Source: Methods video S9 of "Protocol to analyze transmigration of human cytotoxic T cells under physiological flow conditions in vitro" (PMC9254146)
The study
The authors describe an assay in which human CD8+ cytotoxic T cells (CTL), isolated from blood and rested overnight, are flowed over a monolayer of human umbilical vein endothelial cells (HUVEC) in a plastic microchannel. In the standard protocol the HUVEC are inflamed with TNFα for 16-20 h and shear is about 0.7-1 dyne/cm². T cell adhesion, shape, migration and crossing of the monolayer are scored by eye.

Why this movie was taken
It is a teaching example for scoring individual T cells. It is a single-panel, label-free, phase contrast view of a small area of the monolayer. The drawn white ellipse at lower right marks where the T cell of interest enters the frame; it is an annotation, not a structure. Phase contrast serves as the readout of whether a T cell lies on top of or underneath the endothelium. The protocol recommends one image every 5-10 s for 15-30 min with a 10× or 20× objective; the interval, scale and any extra treatment for this clip are not stated.

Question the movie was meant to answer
How do the contrast, shape and position of the T cell entering at the ellipse change over time, and how should its position relative to the endothelium be scored?

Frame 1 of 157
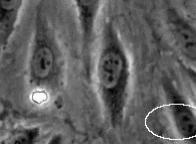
The endothelial cells form the floor of a model vessel, a confluent HUVEC sheet that in the standard protocol has been inflamed with TNFα. They lie elongated and roughly parallel, each spread thin at the edges and thicker around an oval nucleus with dense nucleoli. In other work, TNFα makes such cells display selectins, ICAM-1, VCAM-1 and chemokines. Flowing CD8+ T cells are caught by these, arrest through integrins, polarise and crawl, and some squeeze through or beside endothelial junctions to the underside.

The test here is which side of the sheet a T cell occupies. A cell on top stands into the medium and shifts the light's phase strongly, so it looks bright with a halo; one pressed flat beneath the endothelium loses that halo and turns dark.

At the start, one compact, strongly refractile cell sits below the left-hand nucleus, probably a T cell on the apical surface, though one frame cannot show whether it is crawling, firmly held or even dying. Within the ellipse I can make out endothelium, including a dark perinuclear region with nucleoli, but no distinct T cell yet. The monolayer looks continuous, with no obvious gaps, so a T cell would have to open its own passage to get beneath it.

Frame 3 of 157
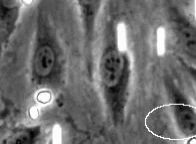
T cells are now being delivered to the endothelium by flow, and some are slowing or stopping on it. Three cells, two over the sheet around the tapered end of the central endothelial cell and one near the lower left, move far enough during a single exposure to smear into parallel bars, which therefore show the flow axis and not the cells' own elongated shape. They are probably still carried in the medium close to the sheet, not yet held by integrins; the smears do not reveal which way they travel.

Other cells are sharp and round, so they are slow or held. One newcomer sits against the refractile cell below the left nucleus, which has rounded slightly and barely shifted relative to the endothelium. Another appears just outside the lower edge of the ellipse, bright and partly out of view; it is a candidate for the T cell of interest. All the sharp ones look apical, and the monolayer is unchanged, so nothing here can be scored as transmigration.

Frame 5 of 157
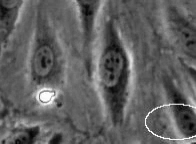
Flow has swept away most of the T cells it delivered, leaving one that resists the drag. The streaking cells are gone and the endothelium beneath them looks intact, which fits cells passing in the medium without lasting adhesion. The sharp newcomer beside the refractile cell has also gone. It was probably only briefly tethered, since selectin and early integrin bonds break easily unless chemokine signals strengthen them.

The remaining cell below the left nucleus has hardly moved but has pushed out a small knob on one side. That shows its surface is active and could be the start of polarisation, with actin driving a leading edge, but a bleb would look similar. It is still bright and haloed, so it remains apical.

The candidate I noted at the ellipse's lower edge is no longer visible, so it may have been a passing cell; only endothelium is distinct there, and the T cell of interest cannot yet be scored.

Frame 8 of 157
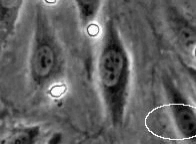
The T cell below the left nucleus has polarised and is crawling over the endothelium. It first stretched out, with a broad front on the side of the earlier knob and a narrow rear. It then shortened while its whole body shifted about one cell length that way, leaving a small trailing point, while the dark granule beside it in the monolayer stayed put. This favours a leading edge over a bleb, and it rules out a dying or firmly parked cell. Probably actin pushes the front, integrins grip ICAM-1 or VCAM-1, and myosin pulls in the rear. It moves mostly across the flow axis, shown by another streaking cell, so drag alone cannot explain its path. It remains bright and haloed, so it is still apical.

New round cells have appeared, one near the border above the central nucleus and others at the field edges. They are sharp enough to be slow or held, but have not polarised. The ellipse still shows only endothelium.

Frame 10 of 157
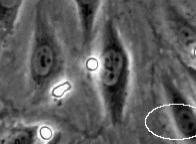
The crawling T cell below the left nucleus has started another step. It sends a narrow extension obliquely away from its old rear, and the small trailing point has been drawn in, so the whole body gains a little ground past the fixed granule. This is probably the same cycle of actin-driven extension and myosin-driven retraction. It keeps its full brightness and halo, so it is still apical.

The round cells behave differently. The one above the central nucleus is no longer there, and a cell of the same size now lies beside that nucleus, nearly three cell diameters away along the flow axis. If it is the same cell, it is rolling or being repeatedly tethered and released rather than held, though a replacement by a new arrival is possible. A round cell at the right edge has stayed in place, which suggests arrest, while another has appeared at lower left.

No T cell is visible in the ellipse, and none has gone dark beneath the endothelium.

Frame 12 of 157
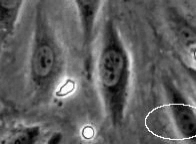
The crawling T cell has completed the step it had begun, moving its body into the narrow extension. That end is now the broad front and the old bulky end has thinned to a tail, while the whole cell has drawn further from the two fixed granules. This probably reflects actin-driven widening at the front as myosin squeezes the rear forward and its adhesions let go. It keeps its brightness and halo, so it is still apical.

The round T cells held on less well. Those beside the central nucleus and at lower left have gone, and a similar one lies about six cell diameters along the flow axis from the first. It could be that cell, released and caught again, or a new arrival. The dark strip uncovered beside the nucleus is probably endothelium, not a T cell gone underneath, because its lower end already showed. The right-edge cell has barely shifted, and the ellipse still holds no T cell to score.

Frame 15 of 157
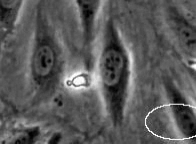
The crawling T cell is still advancing across the flow axis and is now fully polarised, with a wide, thin front and a pinched rear. Its front has reached the pale margin of the central endothelial cell, and the two granules are left well behind. The tail first thickened into a blunt lobe, then narrowed to a small round knob on a neck, probably a uropod that myosin squeezes while rear adhesions release. The front has a greyer fringe, which fits a flattened, actin-rich lamella. It could also be the first probing of a junction, but the body keeps its brightness and halo, so the cell is still apical.

The T cell at the right edge is no longer just arrested. Its visible part turned from rounded to angular, then shifted along the field edge as a wedge with a dark tip, so it is probably polarising, although drag could contribute.

The lower round cell has left intact-looking endothelium, consistent with detachment. The ellipse still holds no T cell.

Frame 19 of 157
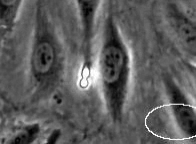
The crawling T cell has changed course, turning along the border of the central endothelial cell instead of crossing it. A pointed front first grew up beside the pale margin while the tail still trailed toward the left nucleus. The tail was then pulled in behind it, so the cell now lies almost parallel to the endothelial long axes. This order suggests that a new actin-rich front steered the turn and myosin reeled in the rear, as drag alone would not readily produce it. The cell may be searching for a permissive site, guided by adhesion molecules or the local relief.

A waist now divides the body into two lobes. It could be a contractile ring, or the cell bending around its nucleus; a pore through the endothelium is possible, but both lobes keep their brightness and halo, so I would still score it apical. The small dark tip adjoins an already dark endothelial strip and is ambiguous.

The right-edge T cell has largely left view, and the ellipse still contains only endothelium.

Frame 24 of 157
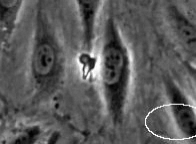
The crawling T cell has pushed a dark, thin front against the endothelial border, and it may be testing the sheet for a way through. The dark tip I called ambiguous at frame 19 broadened, then spread into irregular lobes. The bright body behind it first gathered into one teardrop, pulling in its rear knob, and then shrank to a narrow wedge. Material therefore passes from the thick rear into a thin front, probably with actin spreading the lobes and myosin squeezing the rear after them. The waist was more likely a contraction than a pore, since it vanished with brightness on both sides.

The site lies along the central cell's border, near the end of a neighbouring endothelial process, so a junctional probe is plausible, though the junction itself is not visible. Two readings fit: lobes feeding under the sheet as diapedesis begins, or a lamella flattened on top, which would also look dark. A halo persists around the rounded lobe and part of the body is still bright, so I would not score a crossing yet. The ellipse still holds no T cell.

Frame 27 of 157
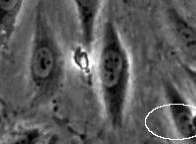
The crawling T cell has drawn its bulk back into a bright body and is moving on over the endothelium, so it has not gone under. The dark lobes refilled to a broad, bright body with a scalloped front. One pointed dark extension then grew ahead of it, directed away from the central cell's border, while the rear narrowed to a small knob. So quick a return suggests the lobes were mainly thin lamella spread on top, although protrusions that briefly probed beneath and withdrew remain possible. The renewed brightness and halo support an apical score.

A dark streak behind the knob is more distinct now that the cell has moved off. It could be an endothelial edge or T cell membrane left behind.

A dark rounded edge with a bright halo has now entered the ellipse at the field edge, over the endothelial cell there. This is probably the T cell of interest, perhaps the one that left view earlier. The halo favours an apical position, with a flattened dark front, but too little is visible to score.

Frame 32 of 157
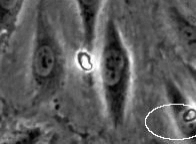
The T cell of interest is crawling into the ellipse, and I would score it provisionally as apical. Its dark edge first broke into thin projections over the endothelial nucleus. A brighter body then followed and gathered into a compact cell with a dark rim, now almost wholly in view. Front first and body after, across the flow axis, fits actin-driven crawling with integrin grip better than drag. Its centre is duller than that of the other crawler, probably because it is flatter. Part of the bright border beside it may belong to the endothelial edge.

The T cell near the central endothelial cell has paused. It withdrew its pointed extension and rear knob and became a compact, fully bright oval with little net movement, which further supports an apical score. A round T cell carried along the flow axis met or passed over it and was then gone. The crawler stayed, so its adhesion resists shear, whereas the newcomer never held firmly.

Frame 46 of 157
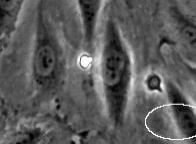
The T cell of interest has crawled across the endothelial cell in the ellipse, passed its bright border and turned onto the neighbour. As the front advanced, the rear drew out into a long, thin tail, probably because uropod adhesions held until myosin contraction and integrin release freed them. At the border the front became angular, the body darkened and the tail was reeled in, leaving a compact dark cell with a short stalk.

This darkening could mark the start of diapedesis at a junction, but flattening on top would look similar. The halo and crisp outline remain strong, so I would still score it apical, with darkness alone insufficient. The endothelium it crossed looks intact.

The T cell beside the central endothelial cell put out small projections, darkened in part, then rounded up fully bright with almost no net movement: probing without crossing.

Beyond the T cell of interest, a dark crescent capping a pale lobe has emerged. It could be a flattened T cell beneath the sheet or an endothelial ruffle.

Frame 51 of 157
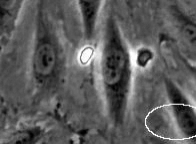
The T cell of interest is still crawling, and it is doing so against the flow. It has moved about two cell diameters to the facing edge of the central endothelial cell, and then along it. Round cells matched from one view to the next (8-12, 29-31) were all carried the opposite way, so drag cannot be moving it. In other work, CD4+ T cells go upstream on HUVEC through LFA-1 and ICAM-1 [PMC6527389], which is a likely grip here too. Its trailing stalk briefly split into short prongs and was drawn in. The body became angular at the border, then notched and bean-like as it turned, consistent with a new actin-rich front and a contracting rear.

It has stayed dark while travelling, beside a T cell that remains fully bright. The rim is darker than the centre, however, and an unbroken halo surrounds the whole outline. In the authors' companion examples, crossed T cells turn almost evenly dark and lose most of their halo. This one therefore looks flattened on top, and no bright-to-dark transfer at a fixed site is seen here; I would score it probably apical.

The bright T cell smoothed into an oval and shifted about half a length, still apical. The dark crescent shrank in place, leaning toward an endothelial ruffle.

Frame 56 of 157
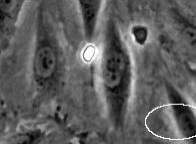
The T cell of interest is crawling steadily upstream along the flank of the central endothelial cell, toward that cell's tapered end. It covers about one and a half cell diameters, losing its bean-like notch and becoming a compact wedge with a broad front and pointed rear. This fits actin-driven advance with myosin drawing in the rear; the drag now opposes it, so its integrin grip must be firm.

Its centre has darkened a little further, probably because the cell has flattened more. The rim is still darker than the centre and the halo is complete, unlike the evenly dark, nearly halo-free look of crossed cells in the authors' companion examples. With no visible crossing, I keep it as probably apical. The endothelial border loses its bright patch after the T cell leaves, probably overlapping halo, though local lifting of the edge is possible.

The bright T cell shifts slightly toward the central cell and stays apical. Another round T cell appeared at lower left and was lost, consistent with weak adhesion. The dark crescent has faded into mottling, further favouring a ruffle.

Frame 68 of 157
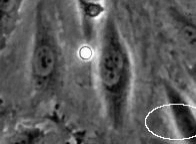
The T cell of interest has continued upstream around the tapered end of the central endothelial cell, then turned across the flow onto the dark neighbouring process beyond it. It kept a fairly even pace of roughly half to two-thirds of a cell length from one new view to the next, with one longer step onto the process. It became a wedge at the tip and now has dark, irregular projections ahead and a pointed rear, consistent with an actin-rich front gaining grip before myosin pulls the rear free.

The pale endothelial strip brightens beside the cell as it passes, which is probably overlapping halo, though lifting of the sheet is possible. The cell's dark rim persists across different endothelial relief, its outline stays crisp and haloed, and its centre is paling again. That is what a flattened cell thickening on top would do, so I keep it as probably apical.

The bright T cell has lost its oval polarity and rounded up, edging slightly away from the central cell, still apical. Round T cells near the left-hand endothelial cell appeared only briefly, again suggesting weak adhesion. The dark streak below the bright cell has largely faded, so it was not a lasting gap.

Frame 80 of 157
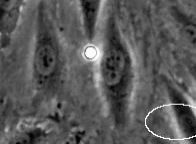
The T cell of interest has crawled off the dark endothelial process and out of view, so it leaves without a witnessed crossing. It moved steadily across the process and over its far border, by more than a cell length, drawing in its pointed rear, probably by the same actin-driven advance and myosin retraction. Its centre became bright partway across, then the body was dark and wedge-shaped again. That reversal fits an apical cell briefly thickening and then flattening, as flattened but uncrossed T cells do in the authors' companion example. Contrast changing with the relief above a cell beneath the sheet is possible but would not explain the persistent halo as well. I would score it apical and not transmigrated, though it was dark and only partly visible at the end, so its later fate is unknown. The process it uncovered is a continuous dark strip with granules, without an obvious gap.

The bright T cell stays round and fully refractile, shifting only a fraction of its diameter back toward the central cell, to the process tip. It remains apical and attached under flow, but is not visibly polarised or crossing.

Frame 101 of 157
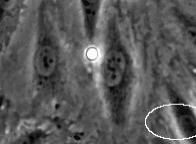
The T cell beside the central endothelial cell remains rounded, but it may be in contact with a small active region of the sheet just downstream. It stays fully bright and haloed and wavers only a fraction of its diameter, so it is held against the flow without crawling and its body is still apical. Just over one cell diameter away along the endothelial border, a faint dark spot widened into a patch, then narrowed to a ragged streak. A small bright bead now lies between the T cell and what remains of it. This could be a thin protrusion probing on or below the endothelium, but the dark patch formed before any visible link, so an endothelial ruffle or local retraction is equally plausible. No transfer of the bright body has begun.

The far flank of the central cell is changing too: its smooth bright border has broken into several ridges, perhaps as its edge thins or retracts.

Another round T cell appeared beside the left-hand nucleus and was quickly lost, again without firm adhesion. The T cell of interest has not come back into view, so its apical score stands.

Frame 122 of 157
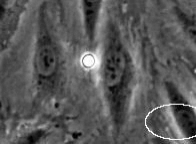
The bright T cell has moved about half a diameter downstream, away from the process tip and toward the small active spot, while the link between them shortened and disappeared. A pale strand first joined the cell to the spot, which darkened into a compact knob. The knob then drew closer to the cell and faded, leaving only a small bump on its rim. I called a ruffle equally plausible at frame 101; this sequence favours a thin protrusion from the T cell that was reeled in, probably by actin and myosin. Because the spot lies downstream, the strand was not a tether holding the cell against drag, and flow alone could account for the body's shift. An endothelial projection attached to the cell remains possible.

The protrusion may have probed the sheet, but the body stayed round, bright and haloed, and no persistent dark lobe formed. I would therefore still score this cell apical. The endothelium it left shows no obvious gap.

On the far flank, the endothelial ridges have sharpened into finger-like folds, some with blunt tips, which could be folds or retraction fibres of a remodelling edge. The T cell of interest has not returned.

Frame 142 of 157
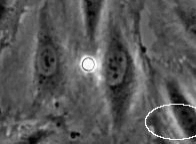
The endothelium itself changes most here: a border on the far flank of the central cell has probably pulled open. The finger-like folds there gave way to a narrow smooth strip, which widened over several views into a smooth, featureless pale patch edged by a thin dark line. An irregular dark clump at its end then compacted into a round knob, and both have since largely held still. Opening followed by arrest fits actomyosin tension parting a weak junction, with the knob as gathered retracted membrane and the patch as bare or barely covered substrate. In other work, TNFα makes HUVEC junctions cycle between transient gaps and lamellipodia that restore VE-cadherin adhesion [PMC12454053]. A thin endothelial lamella spreading there could also look smooth. The T cell of interest crawled along this flank much earlier, but no T cell is visible at the site now, so a link is speculative, and a gap here would not itself show transmigration.

The bright T cell has lost its rim bump and drifted about a quarter diameter downstream along the border, staying round and haloed: still apical and attached, without repolarising. The T cell of interest has not returned.

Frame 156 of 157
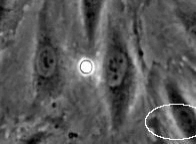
The endothelium is probably resealing the opening on the far flank of the central cell. The smooth pale patch first drew out toward its lower end, then narrowed, and its outer edge dissolved into the mottled texture of the neighbouring cell. Such a gradual closure fits that neighbour spreading an actin-rich lamella over the bare strip, with VE-cadherin contacts perhaps re-forming. A thin lamella that thickened would look similar. The dark line has become ragged and beaded, and the knob remains, so repair or remodelling looks incomplete. With no T cell there, this does not count as transmigration.

The bright T cell slipped a further quarter of its diameter or so downstream, still round and haloed: apical, attached and not crawling. The T cell of interest did not return. It was never seen to cross and kept the dark rim and halo of a flattened apical cell, so I would score it as not transmigrated, with moderate confidence. Part of the endothelium in the ellipse has darkened, without a T cell outline.

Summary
TNFα-inflamed endothelium, in the standard protocol, captures flowing T cells through selectins and chemokine-activated integrins. Held cells may crawl, driven by actin at the front and myosin at the rear, and cross. The interval is not stated, and 66 of the 157 frames repeat the image before, so times are frame numbers only.

Most T cells held weakly: round cells appeared, were carried the same way along the flow axis, and were lost (8-12, 29-31, 96-98). One bright cell gripped, polarised and crawled across the flow (8-19). It darkened in part near the central endothelial cell (24), then became bright again (27), so it probably probed without crossing. By 68 it had rounded up, and it stayed attached and apical to the end, late on slipping about one diameter downstream.

The T cell of interest began entering the ellipse by 27 and was almost wholly in view at 32. It darkened by 46, crawled upstream along the central cell's border (51-56), rounded its tip (68) and was out of view by 80. Later the endothelium itself apparently opened along one border (by 142) and partly closed (156).

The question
Largely answered. The T cell entered with a dark rim and a centre that was still bright at 34. It drew out a long tail, greyed, and was compact and dark by 43-46. It stayed dark as a bean or wedge (51-62), paled, briefly brightened (70), then darkened again as it left.

I would score it apical: flattened and polarised, but not transmigrated, with moderate confidence. Darkness alone misleads here. Throughout its fully visible dark phase (44-62) the rim stayed darker than the centre and the halo stayed essentially complete. In the authors' companion movies, apical T cells look like this, whereas crossed cells are almost evenly dark and lose most of their halo. The return to brightness also argues against a lasting crossing, and no bright body was seen feeding into a dark part at a fixed site. Its darkening did coincide with passing an endothelial border (39-43), and it left view dark, so a later crossing cannot be excluded.

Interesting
1. The T cell of interest crawled against the flow (about 41-62). CD4+ T cells do this on HUVEC through LFA-1 and ICAM-1 [PMC6527389]. The direction is well supported, the molecule a guess; blocking LFA-1 or VLA-4, or reversing the flow, would test it.

2. The other apical T cell lost polarity and stayed round (68-156). A strand joined it to a dark spot about one diameter downstream, then shortened as the cell shifted toward it (101-122). The strand could be a T cell protrusion or an endothelial projection, and flow could explain the shift. Lost chemokine signalling or light damage could explain the rounding. Differently coloured membrane labels, viability dyes and reduced light exposure would test these.

3. An endothelial border first formed ridges and finger-like folds (80-122), then probably opened and partly resealed with no visible T cell there (128-156). This could be a gap followed by lamella spreading, as in TNFα-treated HUVEC [PMC12454053]; a thin lamella could mimic it. Confidence is moderate. VE-cadherin and actin reporters, ROCK inhibition and T cell-free controls would test this.

